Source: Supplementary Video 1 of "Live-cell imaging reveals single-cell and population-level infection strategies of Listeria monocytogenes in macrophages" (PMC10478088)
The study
The authors infect cultured mouse macrophages with fluorescent L. monocytogenes, a food-borne pathogen, and use live-cell confocal microscopy to follow individual bacteria and the host cells they are associated with.

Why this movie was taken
It is part of the basic description of infection of the RAW 264.7 mouse macrophage line. Macrophages are seen in brightfield (grey); the bacteria carry a chromosomally integrated plasmid for constitutive GFP (green), so green marks bacteria. In the matching experiment about one bacterium was added per four macrophages (MOI 0.25), left for 45 min, then unattached bacteria were washed away and gentamicin, which does not cross host membranes, was added to inhibit bacteria outside cells. Time zero is the gentamicin addition. Single panel; the printed clock runs from 0.0 to 10.0 h over 201 frames (about 3 min per frame, if evenly spaced). Scale bar 20 µm.

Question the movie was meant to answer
What becomes of each individual bacterium associated with a macrophage at the start, and how does this compare between bacteria and over time?

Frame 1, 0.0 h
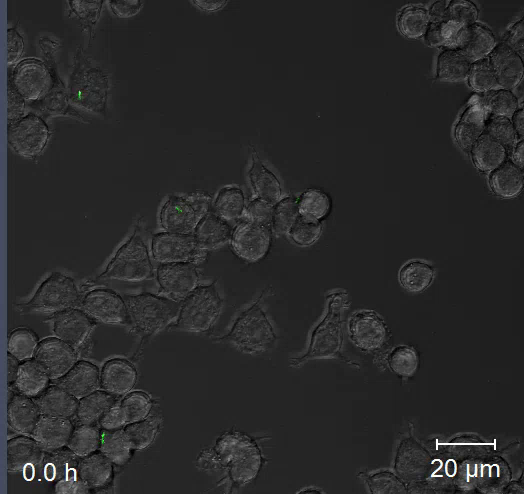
RAW 264.7 macrophages engulf *Listeria* into phagosomes, which acidify and fuse with lysosomes to kill the cargo. From other work, *Listeria* counters with the pore-forming toxin listeriolysin O and phospholipases: a bacterium that breaches its vacuole can multiply in the cytosol, then use ActA to polymerise host actin, move, and push into neighbouring cells. One that fails stays confined or is degraded. Because gentamicin restrains bacteria left outside, sustained growth should come mainly from those inside, and constitutive GFP lets each founder be followed to its own fate.

At time zero infection is sparse, as expected at this low dose. Only four GFP-positive sites are obvious among dozens of macrophages: one in a spread cell of the upper-left group, one over a cell at the left end of the central cluster, a fainter one at the edge of a rounded cell at that cluster's other end, and one near a cell boundary in the lower-left colony. Each is a short rod or small pair, either adjacent bacteria or one dividing. The two lying near cell edges may be only attached; brightfield cannot settle that, nor show whether any bacterium is in a phagosome or the cytosol. The macrophages, some rounded and some spread with tapered processes, look intact, with no evident infection damage.

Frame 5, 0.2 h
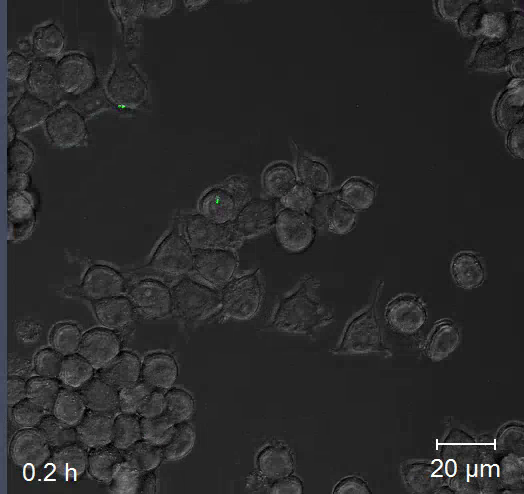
The founders are already diverging, too early for growth to explain it: intracellular *Listeria* typically needs roughly 40 min or more to double. Two sites persist. In the upper-left spread macrophage, the bacterium shifts within minutes to the cell's lower margin and comes to lie along it as two adjoining spots, while the host draws into a pear shape. In the rounded cell of the central cluster, the rod or pair turns but stays over the cell. Host movement and vesicle transport probably account for both shifts; there is no evidence yet of actin-driven motility.

The other two, both near cell edges, are lost by 0.1 h, the one in the lower-left colony abruptly. Detachment or leaving the focal plane fits best; acid quenching of GFP or lysis in a phagosome remains possible, whereas gentamicin would not normally erase GFP this quickly. The macrophages stay active, remodelling their processes and outlines without evident damage; the common displacement of the field is stage drift.

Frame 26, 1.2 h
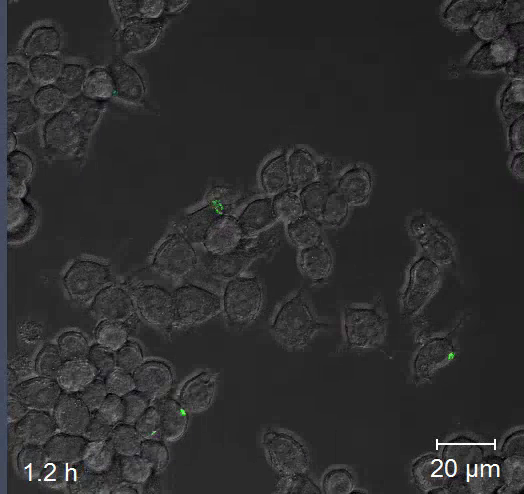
One founder has begun replicating while another fades. In the central cluster, the rod or pair lengthens into a short chain by about 0.7 h and forms a tight group of perhaps four to six bacteria by 1.2 h. Its GFP area roughly doubles between 0.2 and 1.2 h, a doubling time of some 50-60 min. Growth this early suggests vacuole escape, though GFP cannot show the compartment, and the compact group gives no sign of actin-driven spread. In the upper-left macrophage, GFP dims from about 0.7 h, vanishes, then returns as a faint spot, suggesting acidification or degradation in a phagosome, or a shift in focus.

Two bright sites appear in the lower-left colony by 1.1 h and one on an isolated, migrating macrophage by 1.2 h, too abruptly for growth. They were probably brought into focus by host movement, or newly picked up from the medium. GFP also flickers at the central cluster's far end, so the earlier losses there and in the colony cannot be counted as killing. The hosts still crawl and spread actively.

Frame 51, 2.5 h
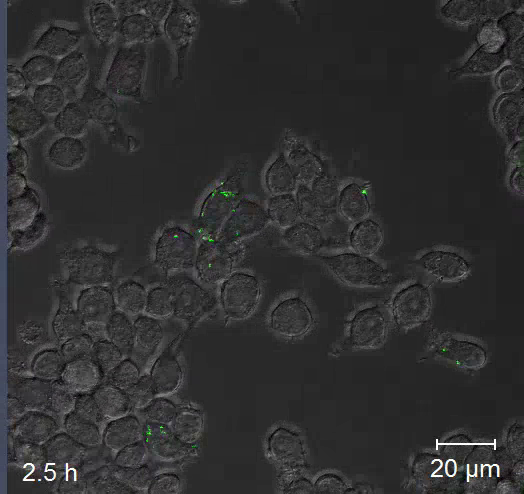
The founder lineage in the central cluster has gone from multiplying in place to dispersing, which strengthens the case for vacuole escape. Its bacteria stay mostly in a compact group until about 1.6 h, separate into two patches by 1.9 h, then scatter. By 2.5 h they line the host's margin and lie over at least three adjoining macrophages, including one to the left that showed none before. ActA-driven motility and cell-to-cell spread is the likely cause, but actin is unlabelled, and host overlap or movement could carry some bacteria.

A second lineage, in the lower-left colony, grows later: a faint spot at 1.4 h becomes two bright clumps by 1.9 h and a loose group of perhaps eight or more by 2.5 h. Its bright neighbour at a cell edge is gone by 1.4 h. Bacteria on the isolated macrophage separate into two spots with little net growth, the far-end site persists at its cell's edge, and the upper-left one stays barely detectable. The heavily infected hosts still look intact.

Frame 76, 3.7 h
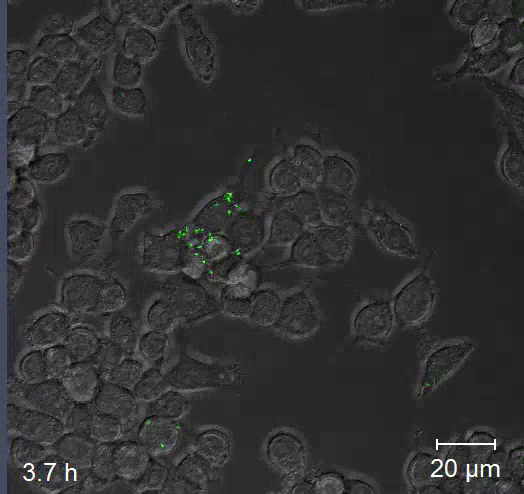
Infected macrophages are now dividing while the central lineage grows through them. At the base of the central cluster, a host carrying bacteria rounds up, then splits into two round daughters between 3.4 and 3.5 h. Bacteria lie over and around both, so host division can hand them to daughters without cell-to-cell spread. Bright rounded bodies at 3.7 h include this pair, so brightness here need not mean lysis. GFP area about doubles over the interval, close to its pace since 1.2 h. Bacteria span several adjoining macrophages, with one at the tip of a slender process; ActA-driven protrusion or carriage by the host could explain it.

In the lower-left colony, the main host also rounds up from about 3.5 h, with its few bacteria displaced to the periphery, as expected on entering mitosis. At the far end, a neighbouring macrophage reaches the bacterium at the host's rim, and by 3.4-3.5 h GFP lies over this new cell. Capture of a surface-bound bacterium fits well, though ActA-driven transfer is possible; its signal then fades. Bacteria on the isolated, migrating cell stay few and dim.

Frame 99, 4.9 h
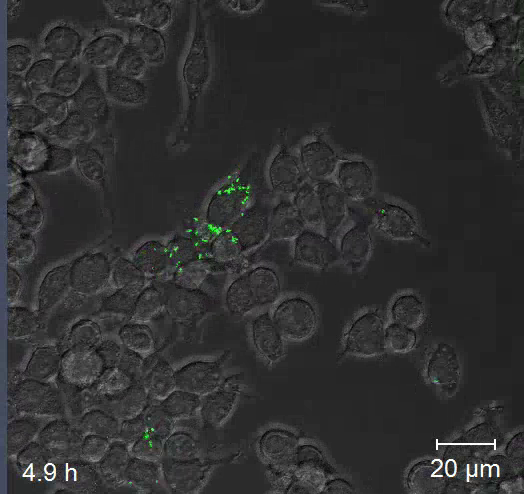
Both growing lineages are being shared out by host division as well as by spread. In the lower-left colony, the rounded host splits at about 3.9 h; its bacteria gather at the cleft between the daughters and by 4.2 h lie over both. In epithelial cells, *Listeria* slows but does not prevent mitosis (PMC7354435), and infection clearly does not block it here. In the central cluster, bacteria line the pear-shaped macrophage's margin and pack densely beside it, with GFP area again about doubling. From 4.3 h they extend over the left-edge macrophage, fitting ActA-driven spread, and that host appears to divide between 4.6 and 4.8 h with bacteria on both halves. The bright daughters at the cluster's base persist for about an hour, then dim and flatten without lysis; a little grainy material lies beside them.

The lower-left lineage makes only a small net gain, and the isolated macrophage keeps one or two dim spots. GFP is seen again from about 3.9 h on the macrophage that took up the far-end bacterium, so its fading was not complete killing. Nearby, an apparently uninfected macrophage rounds up and divides by 4.5 h.

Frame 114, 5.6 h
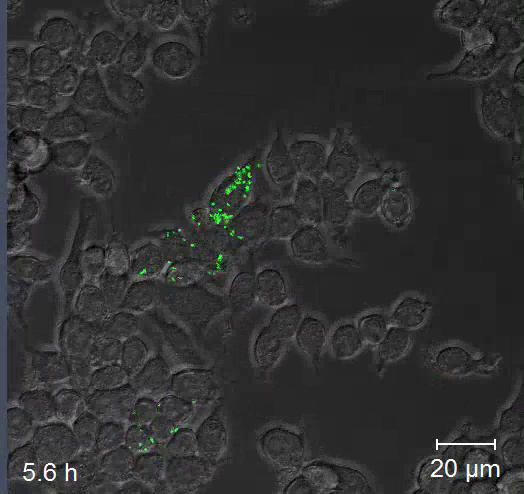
The central lineage keeps multiplying while its spreading edge reaches further into the cluster. In the pear-shaped macrophage, bacteria that lined mainly the far margin at 4.9 h cover much of the cell body by 5.6 h, with a dense clump at its base. At the cluster's left side, a few bacteria lie over the next macrophage by 5.3 h and stay with it, fitting ActA-driven spread, though sliding neighbours could carry some. The cells between these ends lose clear outlines by 5.6 h, and a small rounded, GFP-positive body sits beside the pear-shaped cell; flattening or early death could explain this, but lysis is not evident.

In the lower-left colony, the compact group disperses around and across several macrophages with modest net gain, so this lineage probably spreads too, only more slowly. GFP on the isolated migrating macrophage flickers and is undetectable from 5.4 h; killing or focus could explain it. The far-end signal stays barely visible. Apparently uninfected macrophages keep crawling.

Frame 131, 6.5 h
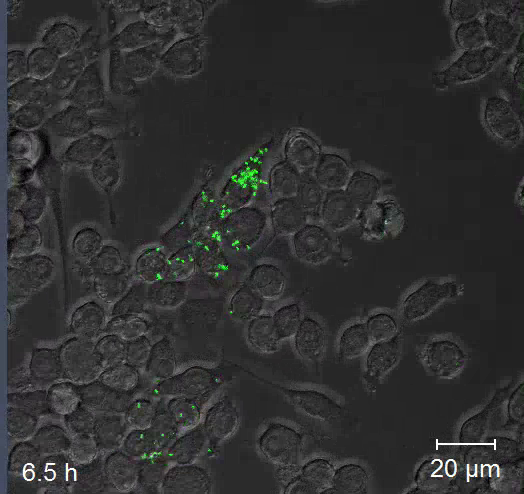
The central lineage redistributes into neighbours while growing more slowly: its GFP area rises about 1.4-fold in nearly an hour. Bacteria still crowd the pear-shaped macrophage, but the clump at its base breaks up over the adjoining cells. Small groups settle along the large oval macrophage beside it, and the two rounded macrophages at the left edge each hold several. By 6.5 h a lone spot lies on a cell below the cluster. ActA-driven spread fits this, though sliding cells could carry bacteria. The hosts between these ends regain outlines, weakening my suggestion of early death there.

At the far end, the macrophage carrying the non-growing bacterium divides. It rounds into a smooth sphere by 5.9-6.1 h, elongates with faint GFP inside, and is two small daughters by 6.2 h. From 6.4 h both become rough and bright; blebbing after division is a likely cause, although damage cannot be excluded. GFP stays faint near their contact.

The lower-left lineage spreads across more macrophages and gains about 1.5-fold, now matching the central lineage. Faint GFP reappears on the isolated macrophage from 6.1 h, so its earlier loss was probably not complete killing.

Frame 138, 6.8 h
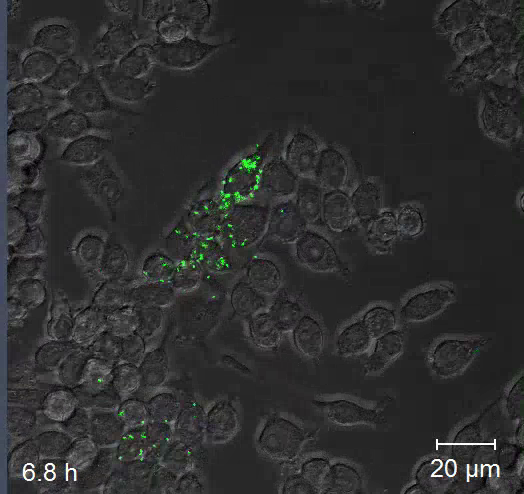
Bacteria in the central lineage are rearranging within their hosts and spreading outward, in less time than one typical doubling. In the pear-shaped macrophage, the packed mass opens by 6.7 h into a peripheral ring around a bacteria-poor centre, probably the nucleus, leaving a dense cap near the tip by 6.8 h. Bacteria also line its contacts with neighbours and become more scattered over the cells toward the left edge. ActA-driven motility could deliver them to these borders, though host reshaping may contribute. From about 6.7 h, sparse GFP appears on a previously clear macrophage beyond the large oval cell, suggesting a new transfer.

In the lower-left colony, one bacterium seems to shift stepwise onto a bright rounded macrophage, by motility or host carriage. The isolated host elongates, with only faint GFP at one end.

At the far end, the two roughened daughters regain smooth, rounded outlines, so their coarse look was transient and not lysis. A GFP spot lies between them at 6.7 h, then dims.

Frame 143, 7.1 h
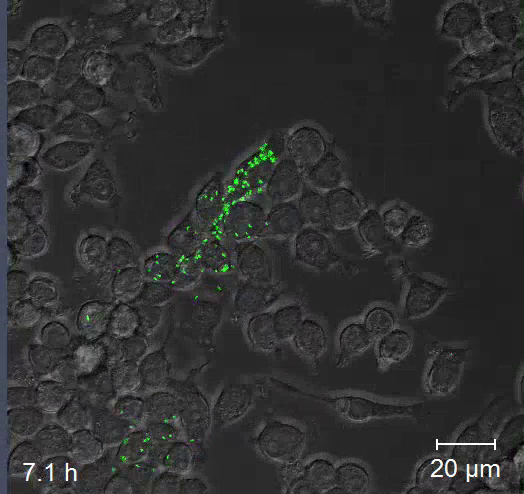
The central lineage is moving through its hosts faster than it is dividing. In the pear-shaped macrophage, the ring and cap give way by 7.0 h to groups at tip and base, then by 7.1 h to a band along one side. Bacteria also form a chain along the contacts between the large oval macrophage and its neighbours, joining the base to the left-edge cells. ActA-driven motility probably delivers bacteria to these borders, a likely route for spread, but host narrowing and sliding may align them too. A few remain below the cluster, and the hosts keep clear outlines.

In the lower-left colony, GFP shows at two or three places around the bright rounded macrophage at 7.0 h, so more than one bacterium is present there and the apparent jump of about 10 µm cannot be assigned to a single mover. The main patch shows little net growth.

GFP on the isolated macrophage is again undetectable. The far-end daughters persist as two similar rounded cells without evident GFP.

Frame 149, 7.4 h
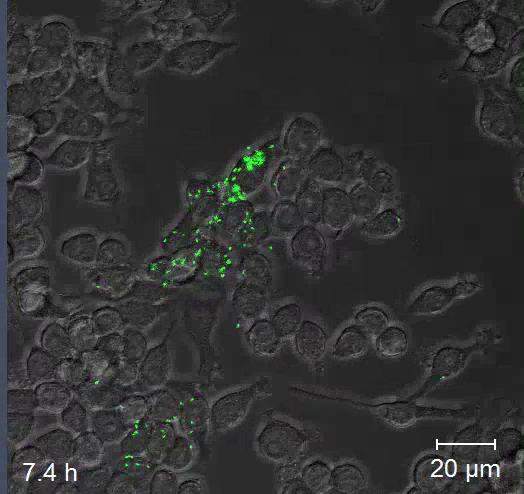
Bacteria in the central lineage are regrouping and pushing outward, again faster than division allows. In the pear-shaped macrophage, the one-sided band reopens around the bacteria-poor centre by 7.2 h, then condenses into clumps near the tip and at the base by 7.4 h. The chain along the oval macrophage breaks up over its neighbours. From 7.2-7.3 h, single bacteria lie along the pear-shaped cell's opposite border and over a previously clear macrophage beyond the left edge. ActA-driven transfer would fit, though host reshaping may contribute. One infected left-edge macrophage turns bright and grainy while flattening into an oval, perhaps early damage, but it has not lysed.

In the lower-left colony, two separate spots are visible at 7.2 h, one over the upper bright macrophage and one below a second bright cell. A spot then stays at that second cell's lower edge through 7.4 h, so these bacteria cannot be read as one that travels back.

The far-end daughters separate and spread, and a faint GFP spot lies on one by 7.4 h, showing that a bacterium persists through host division without visible multiplication. Faint GFP also flickers on a separate macrophage near the long, thin cell.

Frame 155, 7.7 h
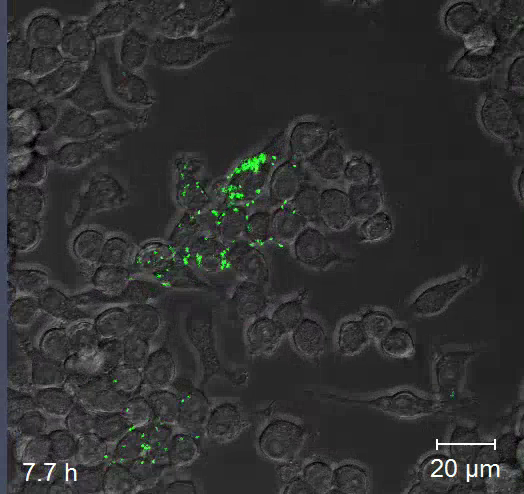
Bacteria in the central lineage keep spreading into neighbours, some by their own movement and some probably carried by their hosts. On the side away from the left edge, single bacteria line up along cell contacts from about 7.6 h. By 7.7 h they lie over macrophages that had few or none, consistent with ActA-driven transfer. In the pear-shaped cell, the base clump loosens while the tip group stretches along the outer margin. Beside it, a small infected macrophage extends away from the cluster with its bacteria scattered through it, so host movement also disperses them. Total GFP changes little, as expected in under one doubling.

The bright, grainy left-edge macrophage appears to round up with a smooth outline by 7.7 h, still holding bacteria, so the early damage I suggested at 7.4 h was more likely reversible reshaping.

The lower-left lineage regroups around one macrophage without clear growth. Faint GFP stays with the macrophage near the long, thin cell as it changes shape, suggesting a persistent, non-growing bacterium. The far-end spot is lost again.

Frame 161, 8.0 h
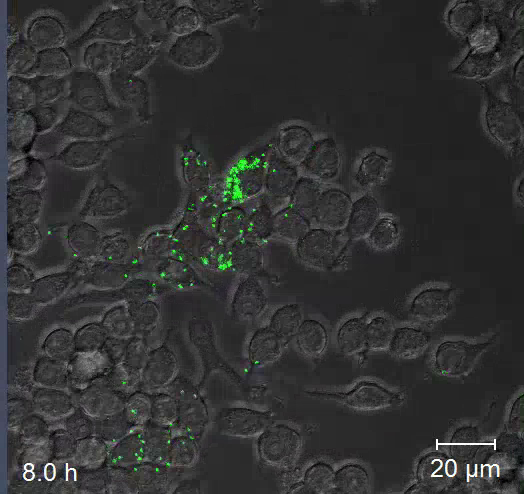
The central lineage breaks out of its cluster over this interval, seeding macrophages that had been clear. From about 7.8 h, single bacteria lie over the rounded macrophages beyond the left edge. One apparently covers about 14 µm between consecutive frames (some 3 min), and by 8.0 h a spot sits past the outermost of them, toward the next colony. That speed suits ActA-driven motility better than host crawling, though identity between frames is uncertain. Below the cluster, two bacteria reach a separate macrophage around 7.8 h and stay at its margin, perhaps delivered through the cell between.

Behind this front, the left-edge clumps scatter into individual bacteria, while the pear-shaped host's tip and base groups merge into an arc around the bacteria-poor centre. Hosts remain intact.

The lower-left lineage fans out around one macrophage with little growth. Faint GFP persists on the macrophage near the long, thin cell, now spread, and on an upper-left one, possibly that founder surviving without multiplying.

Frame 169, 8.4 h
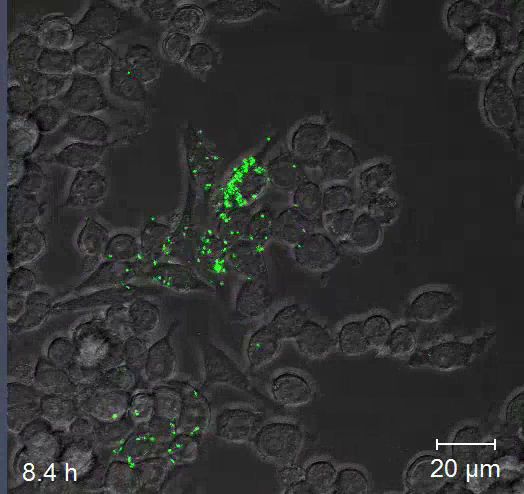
The central lineage keeps spreading by rearrangement rather than obvious growth, while host movement carries some of it. The base clump loosens after about 8.2 h, leaving a small knot with bacteria scattered over neighbouring macrophages. In the pear-shaped host, the arc remains on one side of the bacteria-poor centre. The small infected macrophage stretches outward with bacteria near its tip, and a left-edge host flattens into a spindle that still holds several. From 8.0 h a bacterium accompanies a previously clear rounded macrophage beyond the pear-shaped cell, but it is lost by 8.4 h.

The forward spot beyond the left edge also disappears, after lingering beside a separate macrophage, so reaching a cell need not establish infection; focus loss or killing is possible. Below the cluster, one of the two bacteria now lies over its host rather than at the margin.

The lower-left bacteria outline one macrophage, with a few over its neighbours. A macrophage without visible bacteria apparently divides by 8.3 h, and the long, thin cell retracts and rounds.

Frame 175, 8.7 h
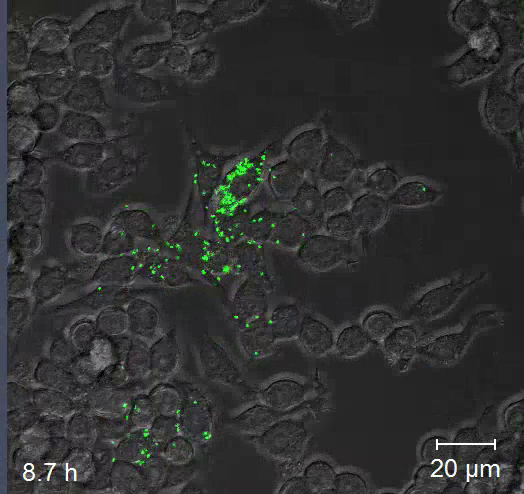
Bacteria of the central lineage now strengthen their foothold below the cluster, more by transfer than by growth. The separate macrophage there goes from one obvious bacterium to about four or five by 8.5-8.7 h, most of them lining its contact with the macrophage above, which leads back to the infected base. One doubling could not supply that many so quickly, so repeated ActA-driven transfer is likely, though some may have come into focus.

In the pear-shaped host, the one-sided arc divides into tip and base groups by 8.5 h, then spreads around the bacteria-poor centre. The base knot shrinks as bacteria scatter over its neighbours. A single bacterium stays with a macrophage beyond the pear-shaped cell from about 8.5 h, suggesting the front is still advancing.

GFP reappears at the far end and moves outward with its elongating macrophage, best explained by host carriage.

The lower-left lineage regroups and is now clearly growing, with GFP area up about 1.5-fold since 8.0 h, proportionally faster than the central lineage. The upper-left spot is again undetectable, and heavily infected hosts show no lysis.

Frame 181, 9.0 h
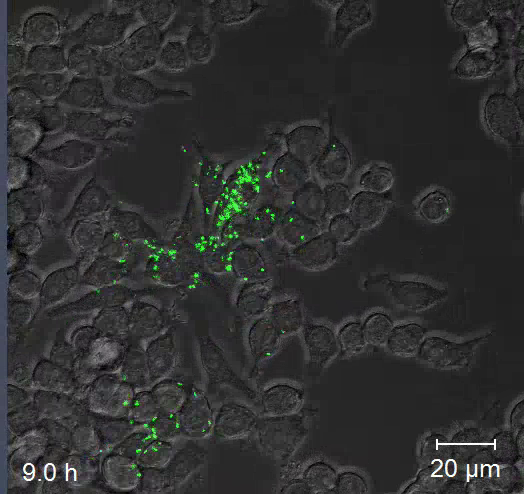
Bacteria in the central lineage are redistributing faster than they divide, and reaching a new cell again proves no guarantee of staying visible there. In the pear-shaped macrophage, they loosen around the bacteria-poor centre by 8.8 h, then gather into a one-sided band by 9.0 h. Those at the base and left edge go from scattered to lining host contacts, where ActA-driven protrusion could transfer them, though host reshaping may align them too.

Around 8.8-8.9 h, a few bacteria appear singly along the narrow cell below the base, then vanish. The separate macrophage below drops from four or five to about two, so the foothold I described at 8.7 h was less secure; focus, movement or killing could explain the loss.

One bacterium persists in the macrophage beyond the pear-shaped cell, supporting the transfer there. The far-end host pulls free of its cluster at about 8.8 h, rounds up as a single isolated cell and takes its bacterium with it, so migration disperses even this non-growing lineage. The lower-left lineage lines cell borders and reaches a lower neighbour, with GFP area still edging up.

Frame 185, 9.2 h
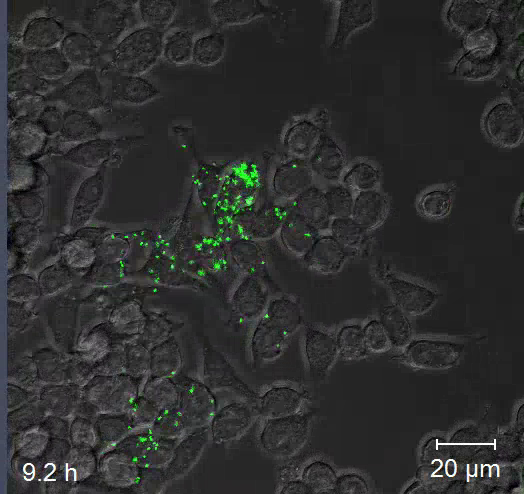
Bacteria of the central lineage are again repositioning within minutes, too fast for growth. In the pear-shaped macrophage, the one-sided band splits into tip and base groups, briefly encircles the bacteria-poor centre by 9.1 h, then leaves a dense cap at the tip while the base group disperses by 9.2 h. The host draws into a rounder shape, so its own contraction may help ActA-driven motility reshuffle them. At the left edge, bacteria line the hosts' lower border around 9.1 h, then scatter.

Below the cluster, a bacterium appears beside the separate macrophage from about 9.1 h and stays, while that cell again holds about three. This makes lasting clearance, which I allowed at 9.0 h, less likely than movement or focus.

A left-edge macrophage without evident bacteria turns bright and rough, so this look does not track visible infection. The small infected macrophage keeps a bacterium near the tip of its long process. The lower-left lineage rearranges without clear growth. The detached far-end macrophage still holds its spot at 9.1 h, and by 9.2 h it is no longer evident.

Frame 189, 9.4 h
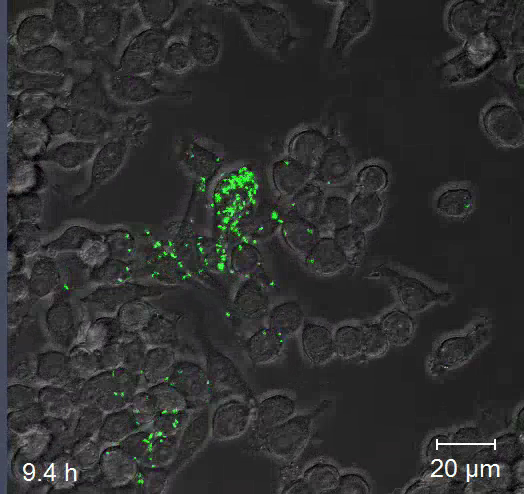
Bacteria of the central lineage are still being dispersed, by their own movement and by host migration. The small infected macrophage hauls its cell body into its long process from about 9.3 h, drawing away from the pear-shaped host with several bacteria on board: clear evidence for host carriage. The pear-shaped macrophage rounds into a smooth oval, and its tip cap loosens into a mass through the body, with a tail reaching a clump at the base. No lysis is evident.

Single bacteria also leave the left edge. One appears roughly 20 µm beyond it by 9.3 h and stays, while another seems to cross toward the lower-left colony and lie beside a round macrophage, but is lost by 9.4 h. ActA-driven motility is plausible, though identity is uncertain. Beyond the pear-shaped cell, a few bacteria now lie on neighbouring macrophages, so that front is widening.

Faint GFP returns on two outlying macrophages, one of them the detached far-end host. That cell now sits alone, so a bacterium persisting inside or on it is likelier than a new arrival. The lower-left lineage regroups without clear growth.

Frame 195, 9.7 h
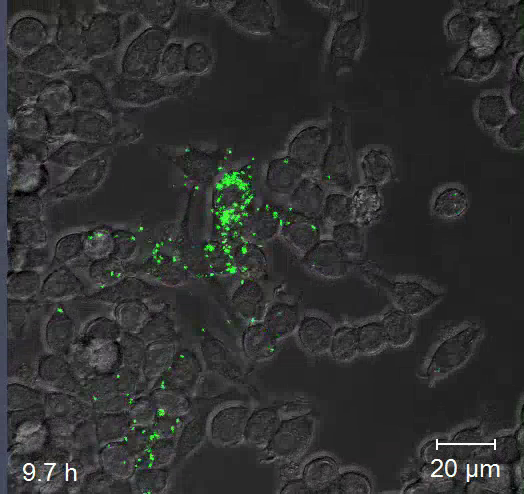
Bacteria of the central lineage push past the left edge onto a macrophage that looked uninfected. Several spots appear over its bright, rough neighbour between 9.6 and 9.7 h, and others line the cell below. A jump within about 3 min is too fast for growth and fits ActA-driven motility, though bacteria above or below the focal plane could have come into view. The bacterium about 20 µm further out stays at the tip of one macrophage, so that advance is holding.

In the pear-shaped host, bacteria clear the centre again by 9.5 h, probably leaving the nucleus ringed, with a trail to the base. By 9.7 h a few lie just beyond its tip, perhaps in protrusions. A string of bacteria also bridges to the macrophages on its other side. There, a cell without visible GFP turns coarsely grainy by 9.6-9.7 h; blebbing death is plausible, but transient ruffling or division is too.

The small infected macrophage spreads flat, keeping a few bacteria. The lower-left lineage scatters without clear growth.

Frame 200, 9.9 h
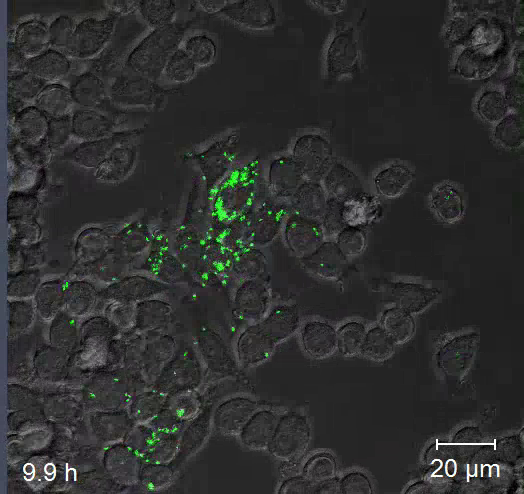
Bacteria in the central lineage keep passing between hosts. At the left edge, a bright spot sits at the rough macrophage's margin around 9.7 h, then shifts outward to the contact with the cell below and lies there by 9.9 h. Its former host smooths out with no evident GFP, so the advance I described at 9.7 h mostly passed through that cell. ActA-driven transfer is plausible. The bacterium further out stays put, and another appears and remains in a macrophage beyond the pear-shaped host. That host's bacteria form an arc around the bacteria-poor centre while the base group disperses.

The grainy macrophage contracts into a compact, bright, rough mass without splitting. Death is the likeliest reading, though the far-end daughters looked similarly rough at 6.5 h and recovered. It carries no visible GFP, so infection may not be the cause.

The lower-left lineage lines borders with no sustained rise, and isolated hosts keep faint GFP. Near the movie's end, the founders' fates remain sharply unequal: one lineage dominates, another is much smaller but still multiplied severalfold after a late start, and others persist faintly or are lost from view.

